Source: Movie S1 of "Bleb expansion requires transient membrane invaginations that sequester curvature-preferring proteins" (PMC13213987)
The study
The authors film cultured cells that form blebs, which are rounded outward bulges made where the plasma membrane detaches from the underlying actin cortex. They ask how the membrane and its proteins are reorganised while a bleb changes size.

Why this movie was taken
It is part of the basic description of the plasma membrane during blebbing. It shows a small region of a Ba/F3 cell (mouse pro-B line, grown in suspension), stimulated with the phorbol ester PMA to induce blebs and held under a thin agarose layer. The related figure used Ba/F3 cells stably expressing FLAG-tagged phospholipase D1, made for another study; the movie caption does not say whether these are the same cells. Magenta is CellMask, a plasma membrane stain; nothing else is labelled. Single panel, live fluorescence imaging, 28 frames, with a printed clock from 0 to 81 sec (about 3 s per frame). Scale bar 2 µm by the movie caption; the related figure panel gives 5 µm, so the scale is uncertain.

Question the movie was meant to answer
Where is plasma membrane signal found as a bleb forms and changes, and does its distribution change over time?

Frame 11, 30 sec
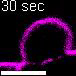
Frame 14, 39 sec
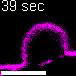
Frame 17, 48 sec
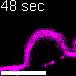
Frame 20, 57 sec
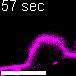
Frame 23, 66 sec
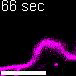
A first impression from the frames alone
Base remnant travels with the moving foot toward the anchored foot. Seen: from about 39 to 57 s the brightest base remnant drifts toward the anchored foot while the moving foot advances in the same direction. By eye, the foot does not clearly gain on the remnant until about 60 s, whereas the gap between remnant and anchored foot narrows. Inference: if the remnant is fixed to the old cortex, it is a landmark, and the early foot movement is not simply membrane re-zippering over stationary cortex. The whole base would be contracting or sliding toward the anchored side, with laying-down of membrane at the moving foot becoming important only later. Notes 5 and 6 saw the drift but did not use it to separate these mechanisms.

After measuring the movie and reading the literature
Bleb base and one foot move together
In one filmed bleb on a mouse blood-line cell, a stained membrane remnant at the base moved sideways along with one edge of the shrinking bleb for about 20 seconds before that edge began to close in on it; what moved the remnant, and whether it marks the old cell skeleton, was not tested.

What is missing comes first: this movie has one bleb, one membrane dye and one focal plane. Whether the base remnant is tied to old actin cortex, and what moved it, cannot be tested here.

What is seen, in 1 of 1 bleb, is clear. The brightest base remnant holds still at 9-30 s, then moves 6.2 px to the right from 39 to 57 s and stops. The left foot starts at about the same time and moves 4.3 px. The gap between them is 21.7 px at 39 s, 23.7 at 57 s and 23.3 at 60 s, and only then falls, to 16.3 px at 81 s. The gap to the right foot shrinks from 15.2 to 9.0 px by 57 s. A foot zipping over a stationary base would have gained from the start, so that simple picture fails for this interval.

The first reader's inference is only partly borne out. Between 36 and 48 s the three visible spots and the left foot move by similar amounts (2.4-3.2 px) with constant spacing, so this looks like a shift rather than contraction of the whole base. Even that is soft: the left spot fuses with the middle one and reads back to the left at 51 s, and the right spot blends into the wall. Only one track is clean.

Several measurements go against the landmark idea. The remnant sinks up to 5.8 px below the line joining the feet, its neighbours fade, and the paper shows these signals to be sections of inward tubes (Fig. 1C,D) that can break off and move (SI Fig. S1G,H). Both cell edges sink by about 5 px. The right corner and a half-hidden lump under the left edge do not move right with the spot, which is weak evidence against whole-cell motion. The lump-to-foot distance grows early, so deposition or stretch may accompany the shift.

Of five other movies opened, two could be tracked and they disagree. In an HT1080 FRAP movie, spots move in with the retracting wall, most near it, though all also sink. In the Cav1 movie the bleb collapses from 40 to about 12 px while two of three spots move at most about 3 px. The behaviour is therefore not general.

The source paper reports fading and fragmentation and ties them to cortical reassembly; in what I read it does not describe motion relative to the feet. Retraction by a contracting new cortex is an existing idea (PMC4632591). What remains new is a timing detail in one bleb. Filming actin with the tubes in three dimensions would decide it.

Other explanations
(1) A loosened or detached SBI drifting in cytoplasm, mainly after 48 s, about 0.25. For: S2 leaves the base line and is alone from 54 s; SI Fig. S1G,H show fragments moving, one along the base toward a foot within 9 s. Against: S2 already moved with the foot before it sank. (2) Cell translation or rotation, or focus change sliding the section along oblique tubes, about 0.28. For: both cell edges sink, single plane, no deep landmark. Against: right corner stays at x 63-64 from 36 s; a lump under the left edge stays at x about 16-18 from 45 to 63 s, but is half hidden by the scale bar and noisy. (3) Re-zippering alone over a stationary base at 39-57 s, about 0.05: predicts a falling foot-spot gap, which did not fall. It suits the phase after 60 s. The lump-to-foot distance rising from about 11 px (45 s) to 15 px (57 s) hints that membrane was laid down or stretched early too, so the proposed order 'slide first, deposit later' is not established. (4) Saturation or compression artefact, about 0.02: S2 lies on dark background and held still to 0.1-0.2 px beforehand.

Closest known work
Nearest: the source PMC13213987 (opened): SBIs fade in retraction, fragments move, old cortex can remain at the base. Left as new: the foot-versus-spot timing in one bleb. PMC4632591 (opened by keyword passages): model in which a reformed cortex contracts and membrane shrinks to retract an axisymmetric bleb; no marked base material or one-sided foot motion in the passages read. PMC7817837 (opened by keyword passages): retraction follows cortex reassembly; no base tracking in those passages. Abstracts only: PMC12699424 (Dictyostelium, old cortex degraded while new forms) and PMC8253594 (cortical flow and cofilin at leader bleb necks).

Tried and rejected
Whole-base contraction at 36-48 s: not supported, spot spacing constant. Three-spot rigidity as strong proof: downgraded, since S1 fuses with S2 and S3 blends with the wall. Left-edge lump as landmark: weak, partly behind the scale bar. sm06 as a repeat: goes against. sm03, sm04, sm10: viewed only, not tracked, so they count neither way. First kymograph script failed and was redone.

